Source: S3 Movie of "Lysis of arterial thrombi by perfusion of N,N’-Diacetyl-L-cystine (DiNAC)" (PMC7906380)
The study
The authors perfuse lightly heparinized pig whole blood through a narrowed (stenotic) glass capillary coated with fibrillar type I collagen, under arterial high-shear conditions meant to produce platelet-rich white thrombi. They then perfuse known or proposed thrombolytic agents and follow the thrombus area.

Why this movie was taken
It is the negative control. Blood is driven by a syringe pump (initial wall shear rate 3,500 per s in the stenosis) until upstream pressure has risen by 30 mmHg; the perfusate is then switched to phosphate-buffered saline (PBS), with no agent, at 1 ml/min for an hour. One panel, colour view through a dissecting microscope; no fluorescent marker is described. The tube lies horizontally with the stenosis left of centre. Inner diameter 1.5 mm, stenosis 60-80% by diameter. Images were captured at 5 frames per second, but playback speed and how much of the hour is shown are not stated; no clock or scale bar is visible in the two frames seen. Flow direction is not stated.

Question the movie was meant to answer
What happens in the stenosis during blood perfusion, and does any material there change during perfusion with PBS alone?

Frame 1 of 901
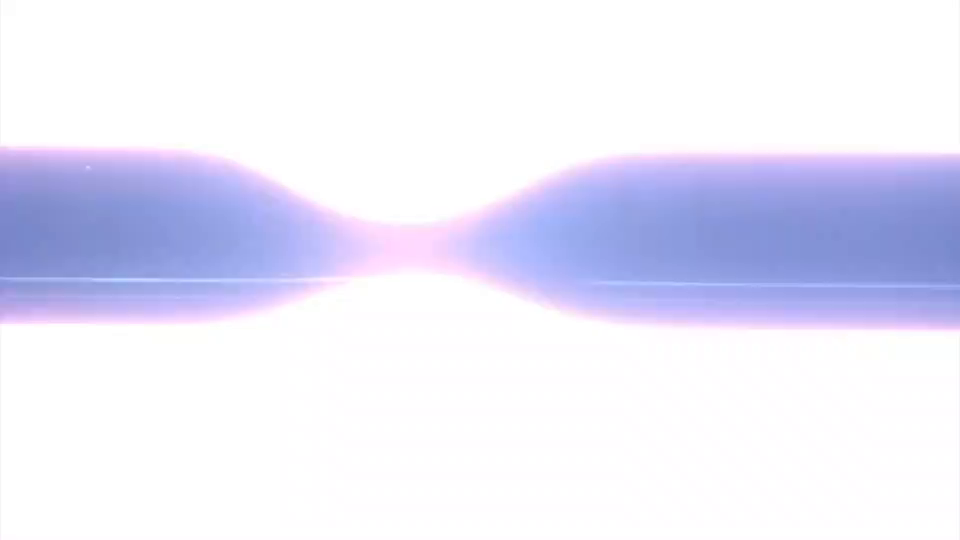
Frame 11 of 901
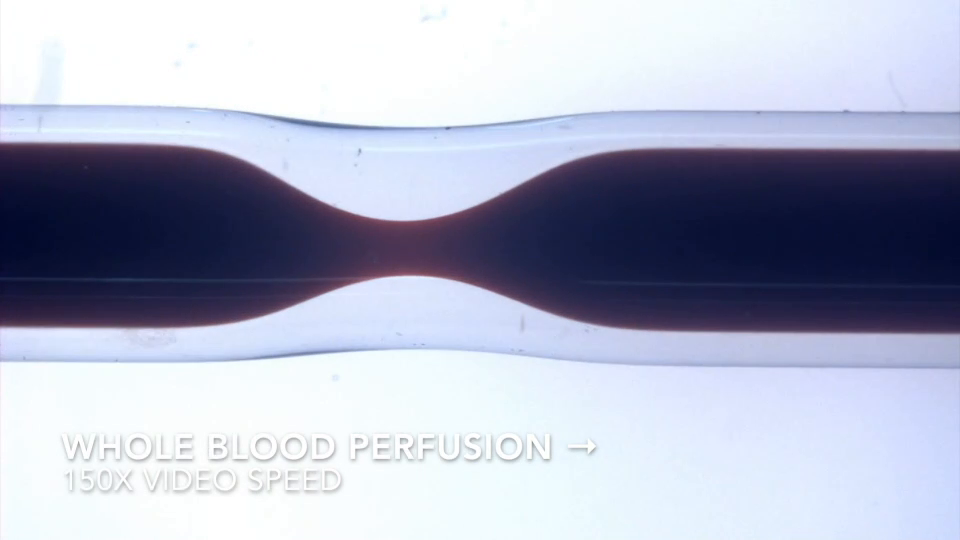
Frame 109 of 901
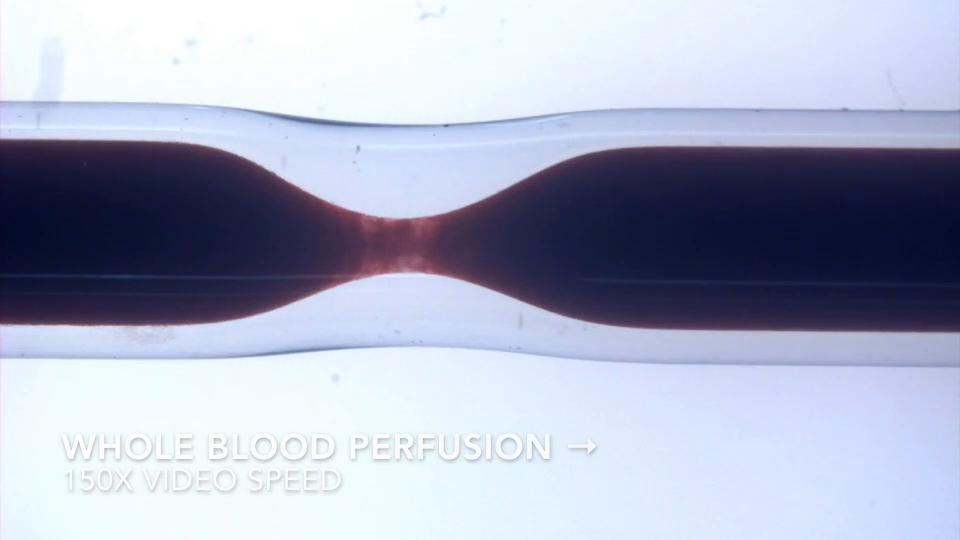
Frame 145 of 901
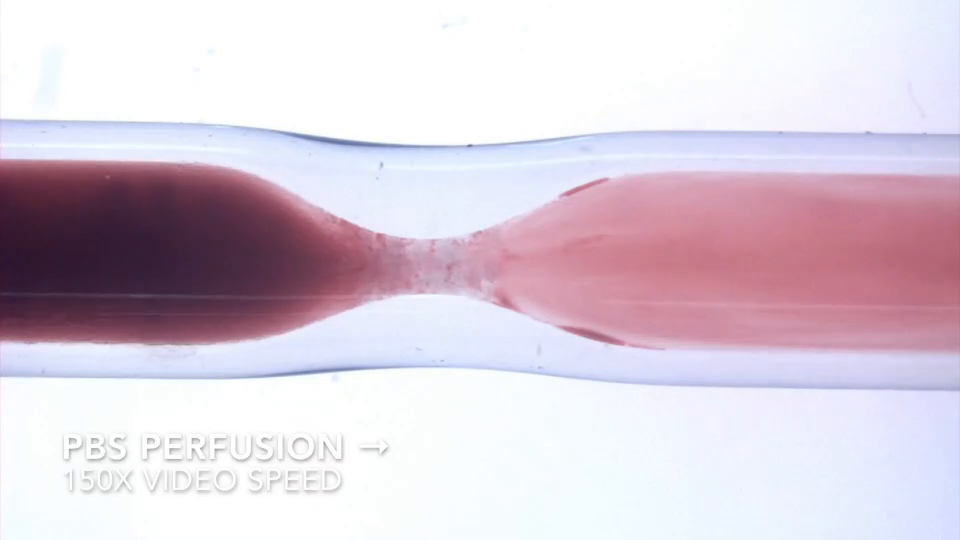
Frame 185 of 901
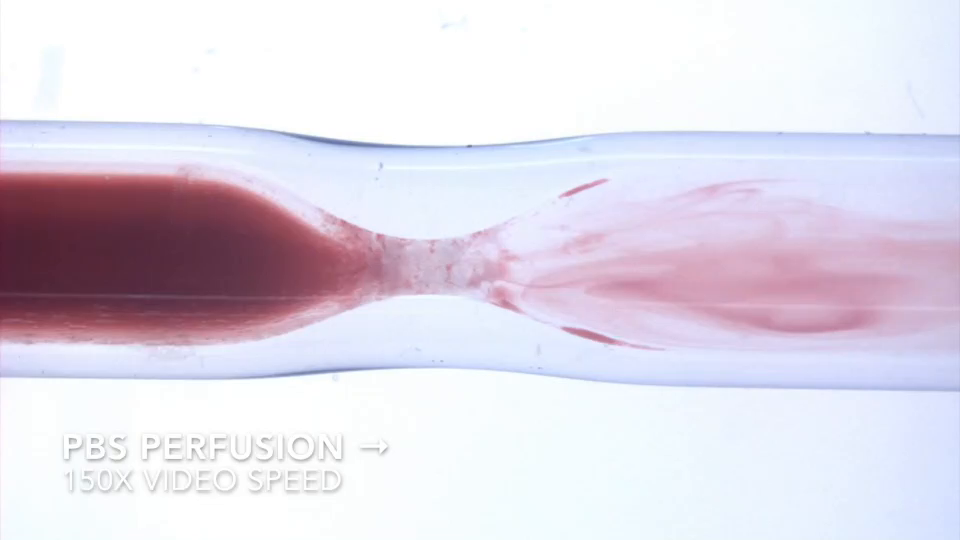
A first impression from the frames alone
A brief mottled white band crosses the throat, possibly an early platelet plug that forms and breaks loose. Seen: at frame 78 a nearly white zone spans the throat while both wide segments stay dense; it is absent at 52 and gone by 103. It has a speckled texture like the clot exposed at frame 129. Inference: this texture, with no paling of the upstream segment, favours a solid red-cell-poor aggregate over a plasma gap. A bubble should also give strong refractive edges, which are not evident. If real, near-occlusion and embolisation occurred before the stable clot, so the pressure trigger may not reflect simple monotonic growth. No fragment is seen leaving.

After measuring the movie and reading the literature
Short-lived white plugs block the narrowed tube
In three of six filmed runs, while blood was being pumped through the narrowed tube, a white clot-like plug briefly filled the throat and vanished, and after each of the four clear cases the pale material on the wall had abruptly increased.

What could not be tested comes first: there is no pressure trace, platelet label, or view of a departing fragment. The plug's composition, the pressure spike and embolisation are therefore inferred.

The white band itself is real. In the PBS control it fills the throat at decoded frame 77 and is absent at 75 and 79. Its rise is 0.253 of background, against 0.015 for the next blood-phase frame, while the wide segments and background are steady. It lasted under about 20 s if playback is 30 frames/s, an inference that fits Fig 1C. The reader's window was too wide.

Similar bands occur twice in the tPA movie and once in the ADAMTS13 movie, before any agent arrives: 4 clear events in 3 of 6 runs. The NAC, DiNAC and abciximab movies show none. A fifth candidate, during a camera shift, is not counted.

A transient red-cell-poor clot plug is the best reading, about 80%. All four bands lack the dark rims expected of air. In one event, the tPA band at 119-121, the upstream edge stays put while the downstream edge moves at roughly 27 um/s, against a calculated blood speed near 180 mm/s. Near-arrest of flow is measured only there. The first reader's texture argument is weak: the band and the later clot do not match in fine pattern.

Pale wall area is higher after all four events, each step exceeding every quiet change in its movie: +534 in the control, +859 and +283 in tPA, +1169 in ADAMTS13. But this has limits. About two thirds of the control's growth is gradual. In the control one patch is lost as others appear. The ADAMTS13 deposit partly falls and recovers. The DiNAC run builds 1785 px without any band, and loses 788 px abruptly without one. Plugs are thus not required for a thrombus, and whether they deposit material is untested.

The paper does not report this. It states that constant flow ensured the thrombi were never fully occlusive and assumes uniform wall growth; Figs 1-4 show no such event. The nearest work opened, PMC11106319 from the same laboratory, describes white clots occluding such capillaries and embolising with an abrupt pressure drop. What is left as new is modest: brief early plugs before the test thrombus is declared, with a jump in wall deposit after each of the four seen. Stored pressure traces and raw images could settle the mechanism.

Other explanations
1. Plug plus cell-free plasma filtered through it, making part of the white zone: about 8%. Fits the advancing downstream edge in S4; a variant, not separable without a label.
2. Moving plasma or saline gap: about 5%. A 0.42 mm slug would clear the throat in about 2 ms (calculated) and smear; no upstream paling; the S4 zone persists for two decoded frames. The persistence argument rests on that one event.
3. Air bubble: about 3%. Air in glass should give dark rims over roughly the outer third of the lumen (optics, inference). Profiles through all four bands are brighter, not darker, toward the walls. Capillary entry pressure is only a few mmHg (estimate), so lodging for about 9 s is unlikely.
4. Pump pause or handling: about 3%. The response letter says flow was paused at 30 mmHg, but stopping flow does not clear red cells from a throat in seconds. Could bear on S5 125-127, which is not counted.
5. Editing artefact: under 1%. Dust marks, tube edge and background are continuous through 75-79.

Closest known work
Nearest, opened in passages: PMC11106319. Same laboratory, porcine blood, syringe pump, 3,500 per s, stenotic glass capillary. White clot occluded at 790 s and had embolised by 825 s, with an abrupt pressure drop; average resistance 260 mmHg in capillaries. Same: occlusion and blow-out. Left as new: brief early events before the thrombus used for testing, and the abrupt rise in wall deposit after them.
PMC3880267 (opened in passages): thrombus detachment, defined as flow resuming after occlusion in a stenotic device. Same kind of event; human blood, different device; wall residue not found in the passages read.
PMC7596481 (opened in passages): growth, embolisation and contraction balance; constant pressure.
Search openings only, not opened: PMC13375435 (Folts cyclic flow reduction), PMC6863762 (occlusive thrombosis review).

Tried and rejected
- Texture match of frame 77 to the exposed clot: first version included the glass edge and was discarded; the lumen-only repeat gave no match from 129 onward. The 0.7 match with neighbours mostly reflects shared shading.
- First fixed-box transient test flagged pans, fades and grey frames; replaced by the centre-line sweep and visual checks.
- Rim test at x=378 was near the band edge and the columns for S4 missed its centre; repeated through the band centres.
- Whole-region step measure separates the main event only modestly; replaced by pale wall area with a null from quiet frames.
- Pale wall area in S1: swings of thousands of pixels from display changes, unusable.
- S4 texture tracking: weak (0.38), so only edges are used.
- Departing fragment: downstream brightness unchanged, but opaque blood makes this uninformative.

